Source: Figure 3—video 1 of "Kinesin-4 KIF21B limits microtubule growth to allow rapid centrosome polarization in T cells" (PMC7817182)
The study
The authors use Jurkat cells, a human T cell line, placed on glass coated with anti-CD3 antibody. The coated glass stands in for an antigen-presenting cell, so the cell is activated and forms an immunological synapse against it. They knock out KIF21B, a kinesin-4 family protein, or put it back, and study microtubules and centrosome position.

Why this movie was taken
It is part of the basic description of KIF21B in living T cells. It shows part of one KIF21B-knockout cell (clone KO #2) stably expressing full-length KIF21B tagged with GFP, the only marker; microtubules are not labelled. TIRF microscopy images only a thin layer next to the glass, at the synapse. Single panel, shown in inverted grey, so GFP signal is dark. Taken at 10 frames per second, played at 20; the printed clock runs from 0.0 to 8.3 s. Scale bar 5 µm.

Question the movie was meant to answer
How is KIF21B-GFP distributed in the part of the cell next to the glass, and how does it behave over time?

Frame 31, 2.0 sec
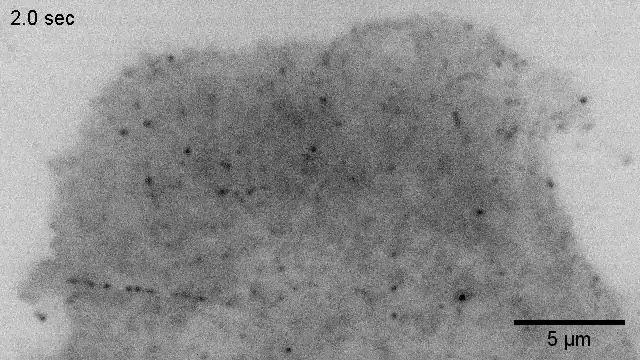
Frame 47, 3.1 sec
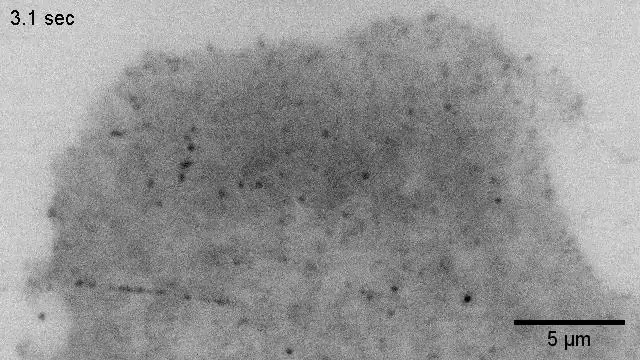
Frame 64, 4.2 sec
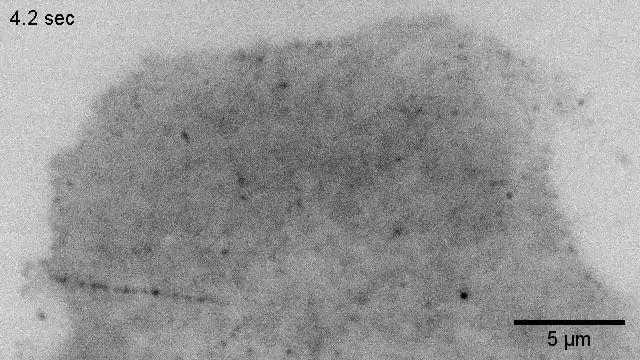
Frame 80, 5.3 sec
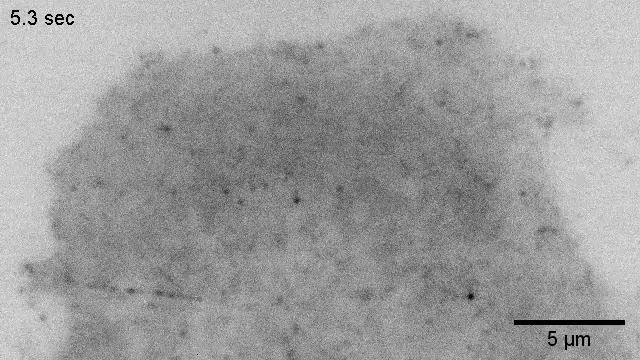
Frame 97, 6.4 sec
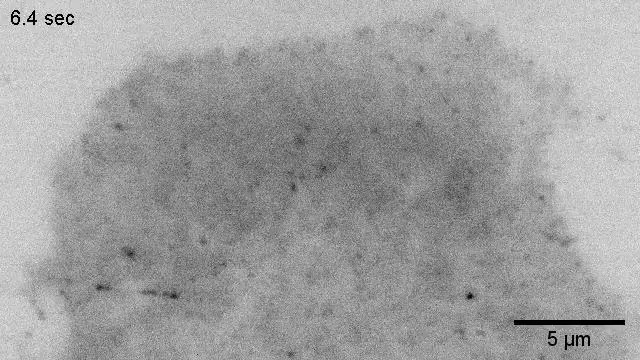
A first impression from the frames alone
Separate motors seconds apart end their runs at nearly the same interior place. Seen: a leftward punctum stalls well short of the margin from about 2.0 s and a follower joins it near 3 s. More than three seconds later the fast left-interior runner stops at about 6.4–6.6 s within a few tenths of a micrometre of that place and disappears. Inference: a shared stopping place on a shared heading suggests a fixed feature, such as a plus end well inside the margin, a roadblock or crossing, or a point where the track leaves the TIRF layer. If it is an end, KIF21B dwells there for about a second and is lost instead of building a lasting cap, so a few motors might act on an end only intermittently. The notes treated these stops separately.

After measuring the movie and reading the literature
Several motors end runs near one interior spot
In one T cell, three of five followed KIF21B motor spots on one curved track ended within about 0.1 micrometre of the same interior place over some 4 seconds, and a fourth ended 0.4 micrometre to the side, as would be expected if they reach one microtubule end, a behaviour already described for this motor.

The question was whether separate KIF21B-GFP spots end their runs at one place inside the left margin. What would settle the cause, a microtubule or plus-end label, is absent, so the cause is untested.

After removing duplicate frames (84 unique images), five leftward lines can be followed by eye on one curved track. Three end at the same place. A walks in at 0.78 µm/s, then slows to 0.30-0.38 µm/s from about 2.0 s; B closes on it; both are gone by about 3.6 s. A faint runner D, which the first reader did not list, ends 0.08 µm away at 5.7-5.8 s. The bright runner E ends at 6.5-6.6 s and does not continue to the margin, but 0.38 µm to the side after a dash of about 3 µm/s. A fifth, faint line fades about 0.65 µm short. So the strong statement is three of five, with E close rather than coincident.

The best reading, about 60%, is a plus end. A's slowing before the stop and its creep near the EB3 growth rate in Figure 4B fit tip-tracking, and B's queueing fits an end or a block. Simple chance models give 0.7-4% for D and E, post hoc.

Several measurements do not help. The last A/B spot dims over four frames while moving outward, as a track rising out of the TIRF layer could give, though A, D and E show no dimming trend in small samples. Weak signal beyond the stop is more frequent than in control boxes (15 of 84 frames against 0-7), partly from the A/B spot itself and partly from a faint spot 0.45 µm further at 7.1-7.3 s. No bright run passes, but a longer track is not excluded.

The behaviour is ordinary for this motor. The source paper, with EB3, reports pausing, tip-tracking and dissociation at plus ends, pauses of 3.0±2.7 s, no clear accumulations, and two motors reaching one end. PMC5383399 reports additional motors stalling at the same plus end in vitro. This cell is in Figure 3A, but its kymograph is of another track.

What is left is small: at one site in one cell, visits seconds apart end at about the same place. That they hold a paused end between visits is a possibility, not a finding; shrinkage and regrowth fits equally. No other movie of the paper can test it.

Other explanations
1. Track leaves the TIRF layer (18%). Test run: amplitude trend towards the stop. It is flat for A at 2.0-3.2 s (rho -0.19, p 0.54), D (p 0.47) and E at 6.1-6.6 s (p 0.42), all small samples, which gives no support; but the last A/B spot falls 48 to 18 in four frames while moving outward, which fits lift-off as well as bleaching or loss of one motor. Needs a depth measurement.

2. Roadblock or crossing (12%). For: A and B queue; a faint spot lies beyond at 7.1-7.3 s. Against: A creeps rather than stopping.

3. Coincidence (7%; about even odds for E alone). With ends placed uniformly, D and E both falling within 8 px along the path has probability 0.04; with exponential run-off 0.007-0.016. This is post hoc, one-dimensional and leaves out C.

4. Artefact (3%). Duplicate frames were removed. A slow vertical registration shift of up to 3.7 px is smooth over 8 s and does not explain E's 5 px upward move in 0.2 s. Spot-based drift check failed. Bleaching can end single spots but not at a shared place.

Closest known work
PMC7817182 (source, opened, passages and figures): same cell line and motor; single motors reach plus ends, pause or tip-track for seconds, and leave; Fig 3F has two successive motors at one end. Differs: EB3 marks the end; this site is not analysed.

PMC5383399 (opened, passages; nearest other paper): in vitro, additional KIF21B arrive and stall at the same plus end, others detach on arrival, one or two molecules can pause growth; accumulation at stationary ends in COS-7 cells. Differs: purified protein or COS-7; single-arrival pauses of 21 s.

PMC2749942 and PMC5482975: search listings only, not opened.

Left as new: only that, at one site, visits 2-3 s apart end at about the same interior position.

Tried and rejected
An automatic linker over the whole field gave 71 tracks but merged separate motors (one "run" spans 0.0-6.6 s), so its endpoint distances were not used. Drift from bright spots failed because the windows jumped. The reader's refutation that E continues to the margin was not met; the refutation by different lines is met for E only. "Dwells about a second" holds for A (about 1.3 s of creep), not D or E (about 0.2 s). My first version stated flatly that nothing is seen beyond the stop; the lower-threshold count does not support that, so it is now limited to bright runs.

